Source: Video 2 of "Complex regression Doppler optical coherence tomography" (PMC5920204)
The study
The authors built a high-speed optical coherence tomography (OCT) system with a 1.68 MHz swept laser and test a new way of computing Doppler shifts, in a flow phantom and in the tubular hearts of living quail embryos cultured in Petri dishes.

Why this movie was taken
It is the day-3 (72 h) part of a longitudinal example in which embryos are imaged at day 2 and day 3 with the same settings. The file is matched to Video 2 by its number; no label confirms the stage. No treatment or dye is described. Left panel: apparently the structural OCT cross-section, brighter where more light is scattered back. Right panel: apparently the Doppler image of the same section, coloured by motion along the beam; no colour bar is shown, but green is probably near zero, warm and cool colours opposite directions, and speckle noise where signal is weak. Each B-scan took 9.52 ms (about 100 per second) over a stated lateral length of 1 mm; playback speed is not given, and there is no clock or scale bar.

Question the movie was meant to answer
What wall motion and blood flow can be seen in the heart at this stage, where, when and in which direction?

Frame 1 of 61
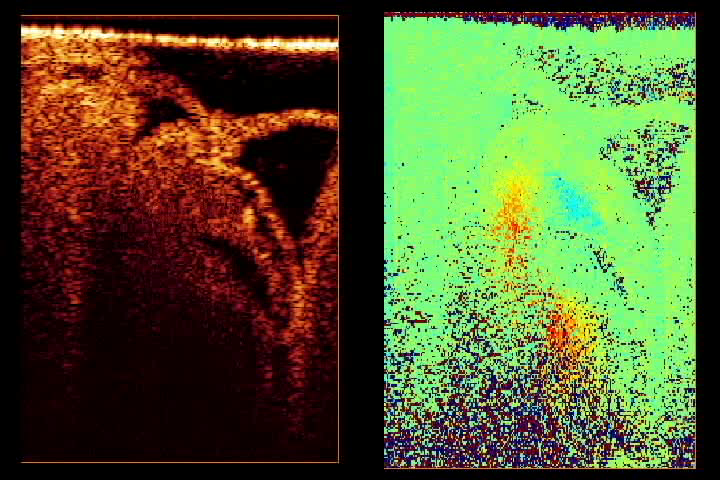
The embryonic quail heart at about three days is a looped, valveless tube. A thin myocardium surrounds cardiac jelly, an acellular matrix that scatters little light, and an endocardium lines the blood-filled lumen. In avian embryos of this age, contraction normally travels from the inflow end through the atrium and ventricle to the outflow tract, while the jelly, thickened into cushions, helps the lumen close and limits backflow. The movie asks when wall and blood move during this cycle. Doppler sees only motion along the beam, so flow across the beam is under-reported.

Here the heart appears to lie beneath a thin covering tissue, beside echo-free spaces that are probably pericardial or other fluid. A curved, strongly scattering wall bounds a grainy interior that is probably blood, whose cells scatter light and dim deeper structures. The dark crescent inside the wall is probably cardiac jelly.

Blood is already moving: two deeper streams share one direction, while a smaller patch nearer the wall moves oppositely. The loop probably crosses the section more than once, or bends within it, though recirculation is possible. The wall capping the streams carries only a faint shift, of the deeper streams' sign, so tissue may be moving slowly with that blood; one frame cannot fix the cardiac phase.

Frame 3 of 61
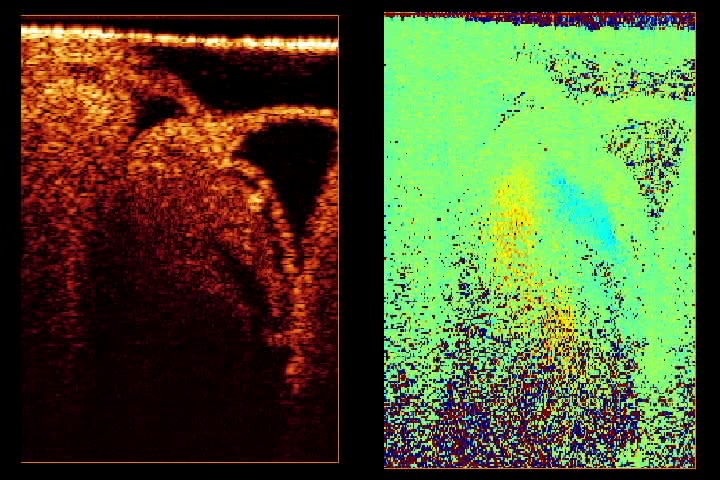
Blood flow along the beam is weakening in one limb of the heart tube while spreading through the other, as expected when a pulse passes its peak or fills the next segment. The two deeper streams fade, the deepest most, and now look like one continuous band; its loss is partly uncertain because signal is weak there. The opposing stream, meanwhile, lengthens along the inside of the curved wall without clearly speeding up.

This supports a bend within the section: blood probably runs along one limb, turns where axial velocity falls to near zero, and returns along the other. Recirculation remains possible.

The opposing stream lies between the outer wall and the dark crescent, so the crescent may be cardiac jelly on the lumen's deeper side. It narrows and shifts slightly as the nearby wall moves outward, perhaps because this limb is filling. That wall and the apex both rise toward the surface and briefly carry a faint shift of the deeper streams' sign. If wall and blood are coded alike, blood in the deeper limb is rising toward the surface too.

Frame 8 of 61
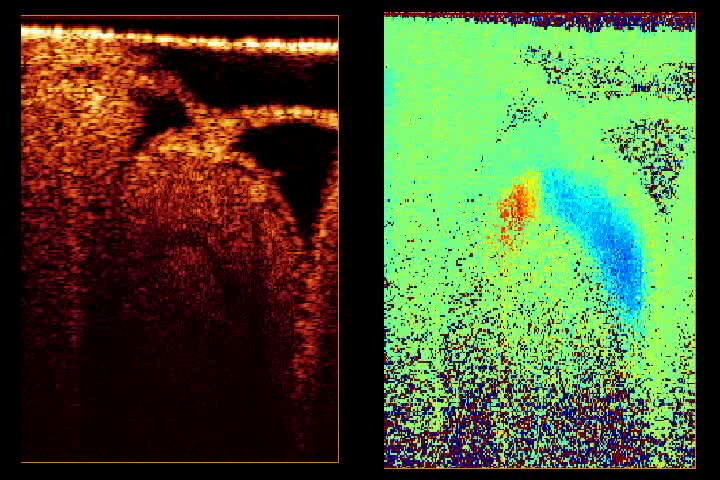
A fresh pulse of blood is being driven around the bend of the heart tube. Flow first lulls in the shorter limb while the outer stream holds its speed and keeps lengthening. Both limbs then surge: the stream along the outer wall accelerates, lengthens and widens, peaking just before this frame, while the opposing limb speeds up in a shorter patch. Because both rise together and meet at the apex, a single stream turning there is now more likely than recirculation, and my earlier idea of one limb handing over to the next weakens. The deepest stream is lost, possibly to low signal.

The dark crescent, probably jelly at the inner curvature, becomes an arch farther from the outer wall as that wall bulges into the neighbouring fluid space. This limb is therefore probably filling, pushed by contraction elsewhere.

Near the apex, the wall sinks as the fluid pocket above it enlarges, with a faint Doppler shift matching the outer stream's sign. The same sign in visibly sinking tissue means motion away from the surface, so blood rises in the shorter limb and descends in the outer one.

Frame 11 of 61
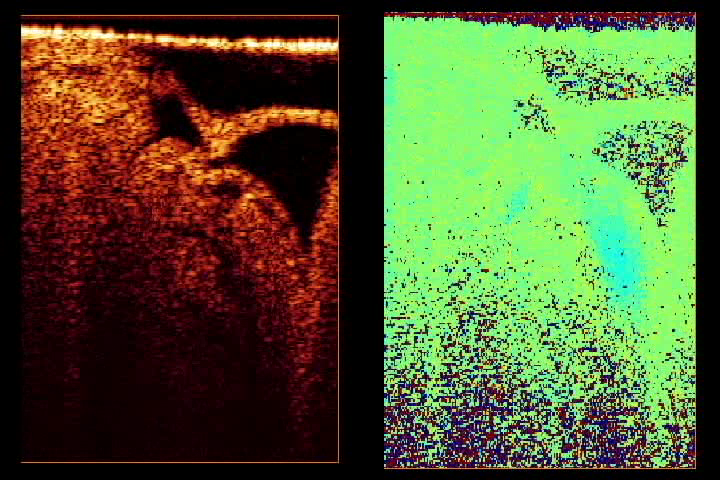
The heart tube is probably contracting and closing at the bend as the pulse ends. Axial flow falls in both limbs, but the shorter limb stops first while the outer limb keeps a weak shift of unchanged sign. That order fits a contraction passing from the shorter limb into the outer one, supporting the tentative direction of flow in the last note, although slowing or a change in beam angle could contribute.

The wall near the apex draws in and folds, and fluid enters a new notch beside the covering tissue. Just beyond the notch, a dark lens opens beneath the thin outer wall as a bright spot on its inner side moves deeper. This is probably myocardium and endocardium separating around cardiac jelly, which thickens as the tube shortens its circumference and helps seal the lumen.

A faint shift of opposite sign now appears where the shorter limb's stream was; it could be slight backflow or inward tissue motion, and one frame cannot decide.

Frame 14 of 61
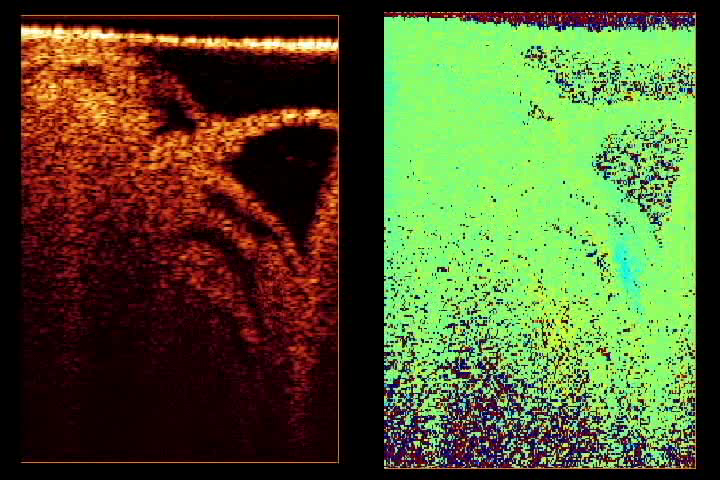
The outer limb is closing progressively away from the bend, squeezing its remaining blood ahead of the contraction. The myocardium loses its outward bulge and straightens as the neighbouring fluid space enlarges. The dark lens beneath it lengthens down the limb, while the inner-curvature crescent extends deeper, so two probable layers of cardiac jelly now flank a narrow scattering band. That band is probably the endocardium drawn together around a nearly emptied lumen, the cushion-like closure known to limit backflow in valveless hearts.

Axial flow fades first near the bend and persists as a thin, deeper streak of unchanged sign. This supports a closing wave travelling along the outer limb, away from the bend.

The brief opposite shift in the shorter limb has gone, so sustained backflow there is unlikely. A weak opposite-sign patch appears deep to the inner crescent, either tissue recoil or blood in another limb; signal is poor there. The fluid pocket above the apex shrinks as the wall rises, perhaps early relaxation or refilling.

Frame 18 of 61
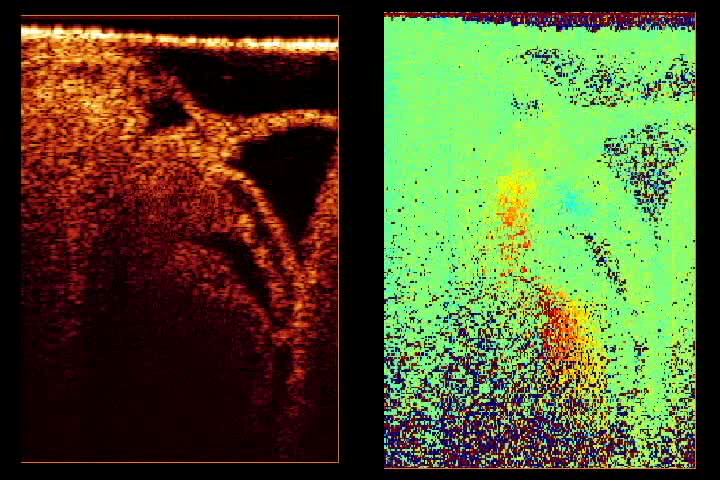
A new pulse of blood is probably entering the shorter limb while the outer limb finishes closing. The outer limb's last axial flow fades out, and its narrow scattering band stays flanked by dark, probable cardiac jelly, so that lumen remains nearly shut. Meanwhile, the patch deep to the inner-curvature jelly stays weak at first, then roughly triples its shift in one frame and becomes a broad stream. A second stream of the same sign appears faintly in the shorter limb and grows toward the bend. This sustained growth makes blood flow a better explanation than the tissue recoil I suggested earlier.

A weak, opposite shift finally emerges just beyond the bend, on the outer side, as if blood is beginning to turn there. The order fits filling from the deeper segment through the shorter limb. The outer wall starts to swing outward in the same frame as the deep stream jumps, so the relaxing wall could be drawing blood in as well as being pushed by contraction upstream, which is not resolved. The deep and shorter-limb streams recall the paired streams at the start, suggesting a recurring phase. The deep stream could instead belong to a separate limb receiving ejected blood.

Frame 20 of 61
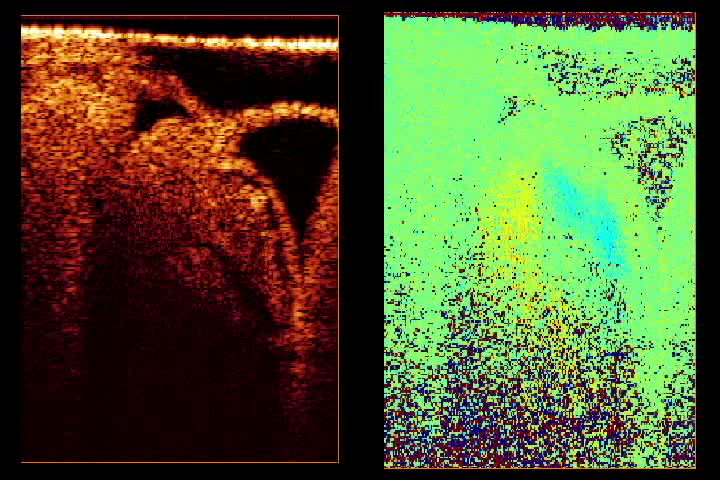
The outer limb is reopening as the new pulse rounds the bend and fills it. Axial flow there grows from a faint patch into a long stream running away from the bend, while the narrow scattering band widens into a grainy, probably blood-filled lumen. The endocardium, with its bright spot, is pressed outward, so the dark layer beneath the myocardium thins. The inner-curvature crescent also narrows, and the myocardium bulges into the neighbouring fluid space, its upper part briefly showing a faint shift of the shorter limb's sign as it rises. Cardiac jelly probably spreads thinner as the tube's circumference grows, reversing the closure seen earlier.

The deep and shorter-limb streams briefly join into one band before both slow, the deeper one most. That continuity favours a single path through the bend over the separate limb I allowed for. Upstream contraction probably drives the filling, although elastic recoil of the jelly and relaxing wall, proposed to suck blood into tubular hearts (PMC6463132), could help. The flow pattern again resembles the opening frames, so a new cycle has probably begun.

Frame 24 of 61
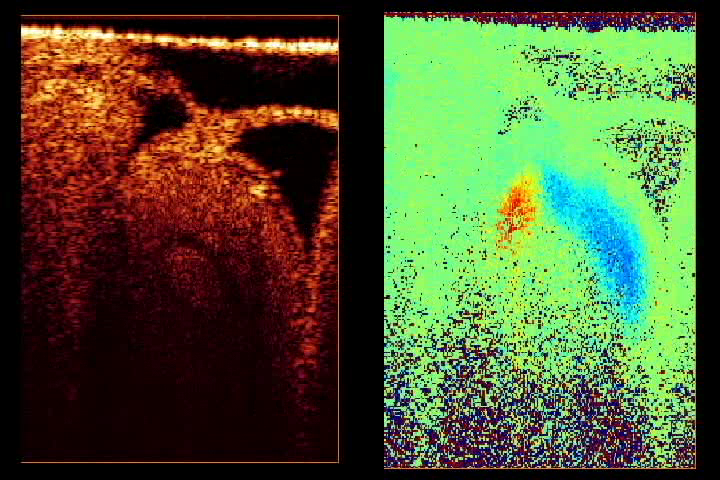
The heart tube is repeating its strong pulse: after the weaker early flow in the outer limb, which levels off while the shorter limb's inflow wanes, blood surges around the bend. Both limbs accelerate together. The outer stream then peaks and lengthens deeper before easing slightly, much like the surge around frames 7 and 8 and about 16 frames after it. This recurrence supports a two-step beat, with gentle filling followed by a stronger push, probably from contraction upstream.

The outer lumen distends, its grainy blood broadening as the dark layer under the myocardium all but disappears and the bright endocardial spot comes to lie against the wall. Cardiac jelly there is probably compressed and stretched.

The shorter limb's stream retreats toward the bend from its deep end, yet stays fast there, fitting emptying toward the apex, though a changing beam angle could contribute. The apex sinks as the fluid pocket enlarges, again with a faint shift matching the outer stream. That repetition strengthens the reading that blood rises in the shorter limb and descends in the outer one.

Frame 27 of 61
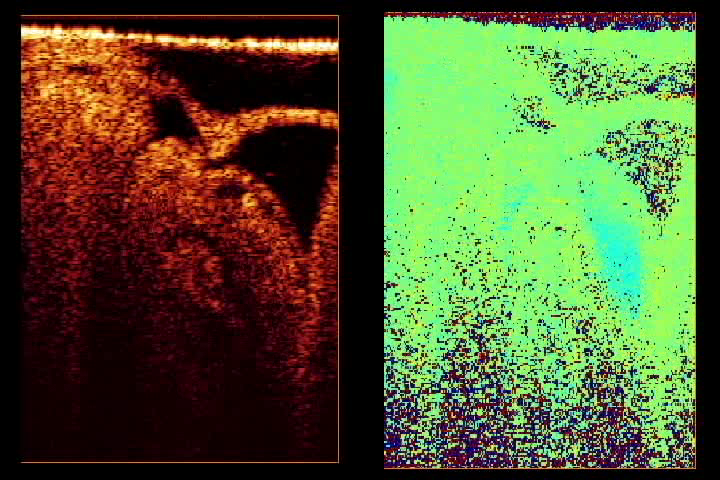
The bend of the heart tube is contracting shut again, ending the strong pulse in the same order as around frame 11. Both limbs slow abruptly. The shorter limb's stream shrinks to a patch beside the bend and vanishes, while the outer stream clears from the bend but persists deeper with unchanged sign. This again fits closure passing from the shorter limb into the outer one.

The wall near the apex folds in as flow fails, and a dark lens opens beneath the myocardium beside the bright endocardial spot, probably cardiac jelly thickening again. The deeper curved tissue shows more clearly, perhaps because less blood overlies and dims it.

The faint opposite shift in the shorter limb returns at the same phase, so it is probably a real part of the beat: slight backflow before the lumen seals, or inward tissue motion. The beat repeats about every 16 frames; at 100 frames per second that would be implausibly fast for this heart, so the movie probably omits or combines B-scans.

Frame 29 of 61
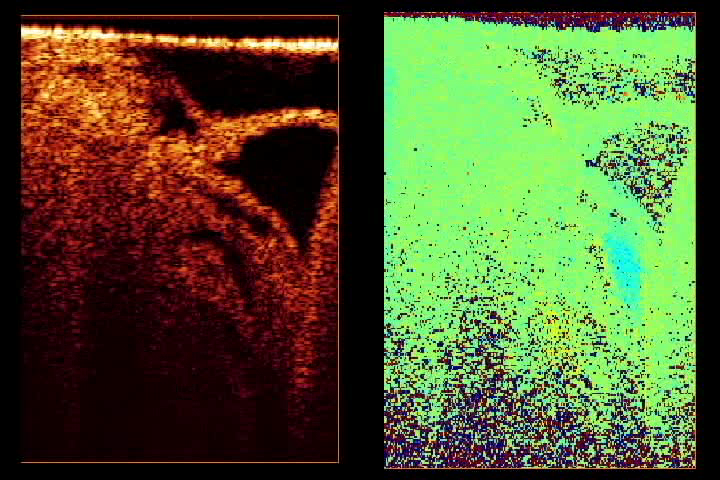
The outer limb is emptying behind a closing front that moves away from the bend. The bend end of its stream retreats steadily while the deep end stays in place, and the remaining streak narrows but shows a slightly stronger shift of the same sign. The walls are probably squeezing the same blood through a smaller lumen, although a better alignment with the beam could also raise the shift.

The myocardium straightens as the dark lens beneath it stretches down the limb. The inner-curvature crescent also sharpens and extends deeper, so the probable jelly layers again flank a thin scattering band. This repeats the closure near frame 14, now with the jelly shape tracking the loss of flow.

The brief opposite shift in the shorter limb has gone, so any backflow was short-lived. A weak patch of opposite sign to the outer stream reappears deep to the crescent; at this phase last beat it grew into inflow, so it is probably the next filling beginning before the outer limb has finished emptying.

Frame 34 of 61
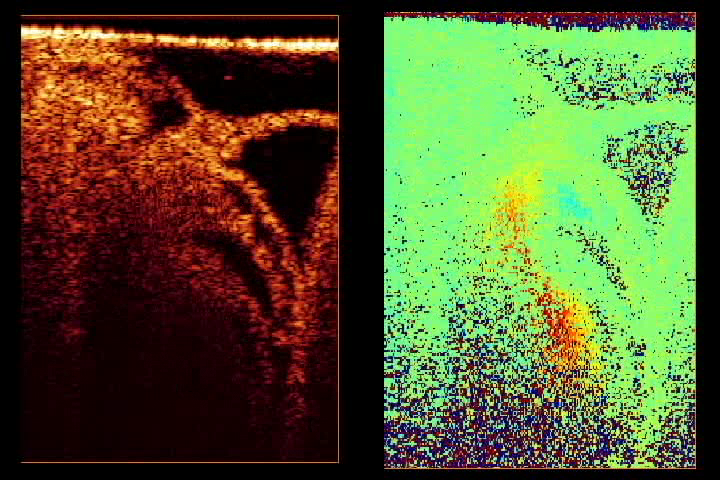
The heart tube has begun its next filling, and blood climbs the shorter limb to the bend only after the outer limb has emptied. The outer stream thins and vanishes first. The weak deep patch then persists, a faint thread links it to the shorter limb, and both accelerate together with the same sign, so the patch was the start of inflow, as proposed. This near-continuous path strengthens the single-stream reading, probably driven by upstream contraction outside the clear view.

Moving blood also scrambles the speckle in the shorter limb, giving a streaky texture where Doppler rises, and deeper tissue dims, probably because more blood lies above it.

Near the bend, the folded wall smooths outward as the apex fills. A small opposite shift appears just past the turn, while farther down the outer limb the lumen is still a narrow band between probable jelly layers. Closure there may thus briefly hold blood at the bend before the limb reopens. This matches frame 18, about 16 frames earlier, although frames 32 and 33 are one repeated image, so the pause between them is not physiological.

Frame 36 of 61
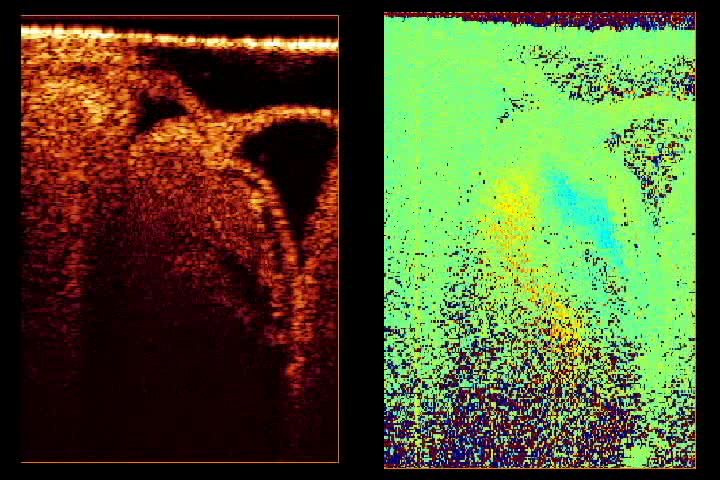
The bend is filling and the outer limb is reopening as the inflow pulse passes its peak. The deep and shorter-limb streams stay joined but slow, while the opposing stream grows from a patch just past the turn into a long streak down the outer limb. Because outflow from the bend rises while inflow falls, the compliant bend probably stores some blood and releases it downstream, although changing beam angles could also alter these speeds.

The wall supports this: the apex swells upward into a rounded dome. A faint shift of the shorter limb's sign appears in the outer wall midway through, then fades, just as that wall swings outward and up. Rising tissue and the shorter limb's blood therefore share a sign, which agrees with blood rising there.

The endocardial spot is carried out against the myocardium as the dark lens thins, and the inner crescent sinks and blurs. Cardiac jelly is probably being spread and compressed again by the widening lumen. This repeats the filling near frame 20, about 16 frames earlier, so the beat remains regular.

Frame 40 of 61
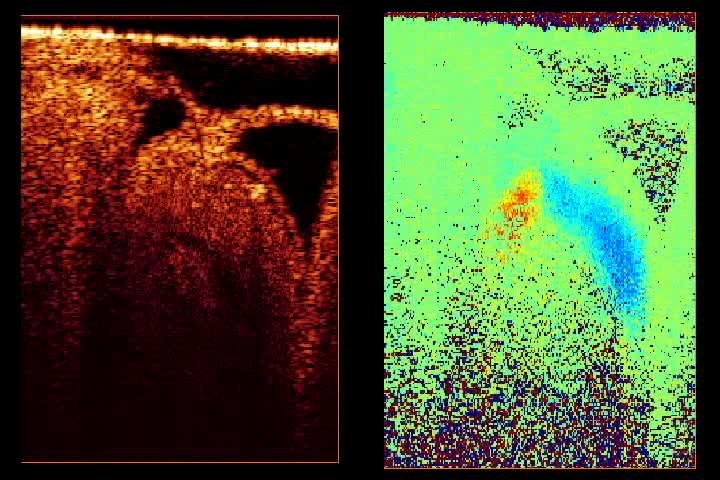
The strong push of the beat is again driving blood around the bend, and the apex begins to draw in while flow is still fast. After a brief lull in the shorter limb, during which the outer stream keeps lengthening, both limbs speed up sharply within one frame, and the outer stream peaks a frame later, then eases. So steep a rise suggests active contraction upstream, more than passive filling, though its source is still outside the clear view. The shift is largest where the outer limb turns steeply downward, which may reflect better alignment with the beam rather than truly faster blood.

The outer lumen fills with streaky, moving blood and the jelly layer beneath the myocardium almost vanishes. The shorter limb's stream then retreats from its deep end toward the bend, staying fast there, as the fluid pocket above the apex enlarges and the wall shows a faint shift matching the outer stream. The wall is therefore probably starting to squeeze blood onward before axial flow fails. This matches frame 24, the third such surge.

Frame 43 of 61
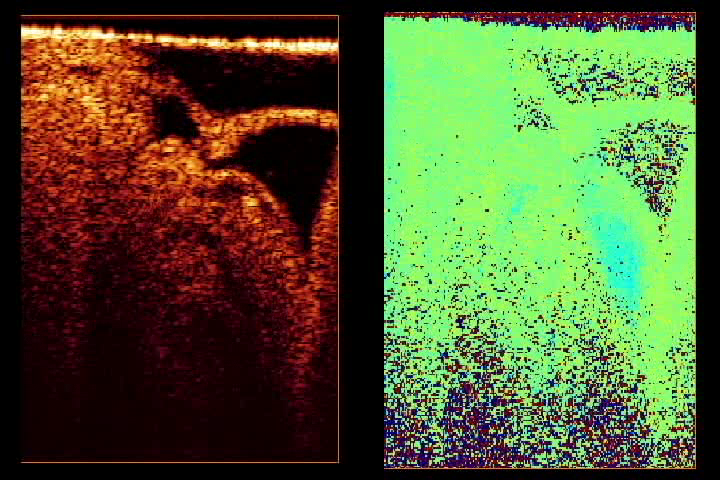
The bend is squeezing shut for the third time, pushing the last of the strong pulse down the outer limb. The shorter limb's stream contracts to a patch at the bend and is almost gone within two frames, before the outer stream fades. That outer stream weakens more gradually, then clears from the bend while its deeper part persists. This again fits closure passing from the shorter limb into the outer one.

The apical wall bunches into a rounded, layered knob, probably thickened myocardium and inner lining folded around a collapsing lumen. Fluid enters the notch beside it, and the dark lens of probable jelly reopens beneath the outer myocardium. The streaky, blood-like texture fades as deeper tissue reappears, consistent with the bend emptying.

Wall near the notch sinks with a faint shift of the outer stream's sign, strengthening the view that outer blood descends. The brief reversed patch in the shorter limb also returns; because it lies just beneath the folding wall, inward tissue motion remains as plausible as backflow.

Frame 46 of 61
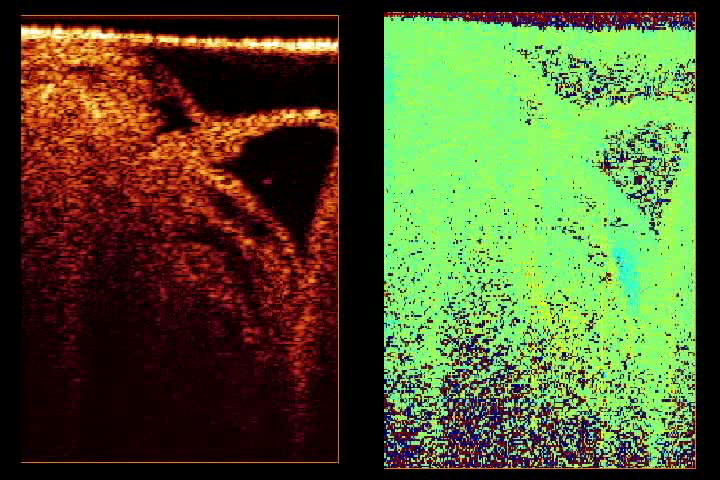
The outer limb is closing behind the last of the pulse, while the next inflow already starts on the far side of the closed stretch. The outer stream clears from the bend and keeps its sign; it stays strong while narrowing, then shrinks to a thin, deeper streak. Maintained speed in a smaller lumen fits active squeezing more than passive run-down, though beam angle could contribute.

The myocardium straightens as the dark lens beneath it lengthens and the inner crescent reappears, so probable jelly flanks a narrow endocardial band. The remaining streak lies along the band's deeper continuation, supporting its identity as the collapsing lumen.

The reversed patch in the shorter limb vanishes at once. A weak opposite-sign patch then appears deep to the crescent and extends toward that limb, as the fluid pocket above the apex shrinks. The sealed bend therefore probably separates outgoing from incoming blood, doing the work of a valve. This matches frame 29 to 30, a third closure.

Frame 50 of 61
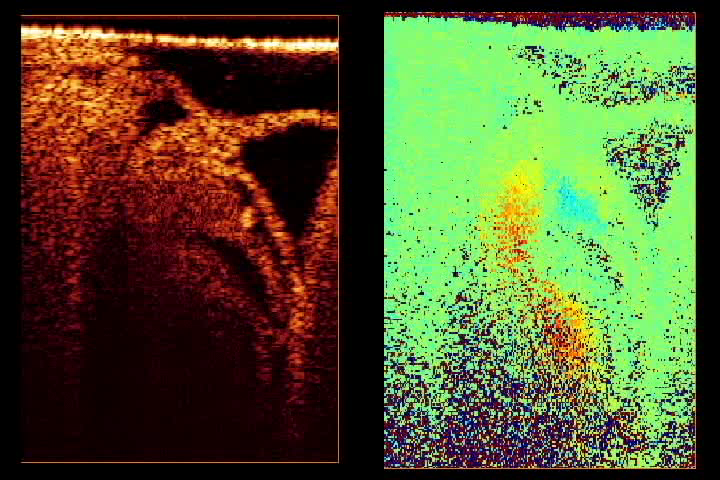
Blood returns to the deep and shorter limbs first, and the outer limb's wall swings outward with that inflow, before any flow is visible in the outer limb itself. Its last axial flow disappears, and its wall stays straight while the deep patch is weak. The myocardium then curves outward in the same frame as the deep stream abruptly strengthens, while the lumen is still a thin endocardial band between thick, dark layers of probable jelly. This simultaneity cannot separate elastic recoil drawing blood in from incoming blood, or neighbouring segments, pushing the wall out.

Inflow builds in sequence: the deep stream strengthens first, a thread joins it to the shorter limb, and that limb's stream then widens toward the bend while the deep one stays strong. Only then does an opposite shift appear just past the turn. This order fits a pulse travelling along one path, probably driven by upstream contraction that is not resolved.

Streaky, moving blood now fills the bend, pressing the endocardial spot outward and thinning the adjacent jelly, while the lumen farther down remains narrow. Reopening thus starts at the bend, as closure did, which resembles a peristaltic wave and matches frame 34.

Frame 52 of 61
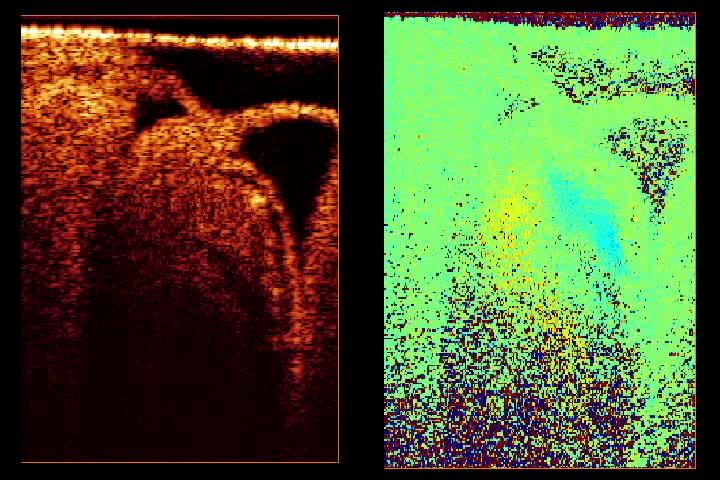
The outer limb is being opened by blood passing through the bend, and the opening moves away from the bend as the inflow wanes. The deep and shorter-limb streams stay linked but both slow, most clearly by this frame. The outer stream, meanwhile, lengthens steadily from its patch just past the turn. Outflow growing while inflow falls again suggests that the compliant bend stores blood and passes it on, with beam angle still a caveat.

The endocardium is pushed outward, its bright spot now almost against the myocardium, while farther down only a thin dark slit of probable jelly remains beneath the wall. The inner crescent sinks and blurs as grainy blood widens the lumen. The apex rounds into a dome, and the nearby outer wall briefly shows the shorter limb's shift before losing it. This fits a wall pushed outward by filling and then slowing, as at frame 36, about 16 frames earlier.

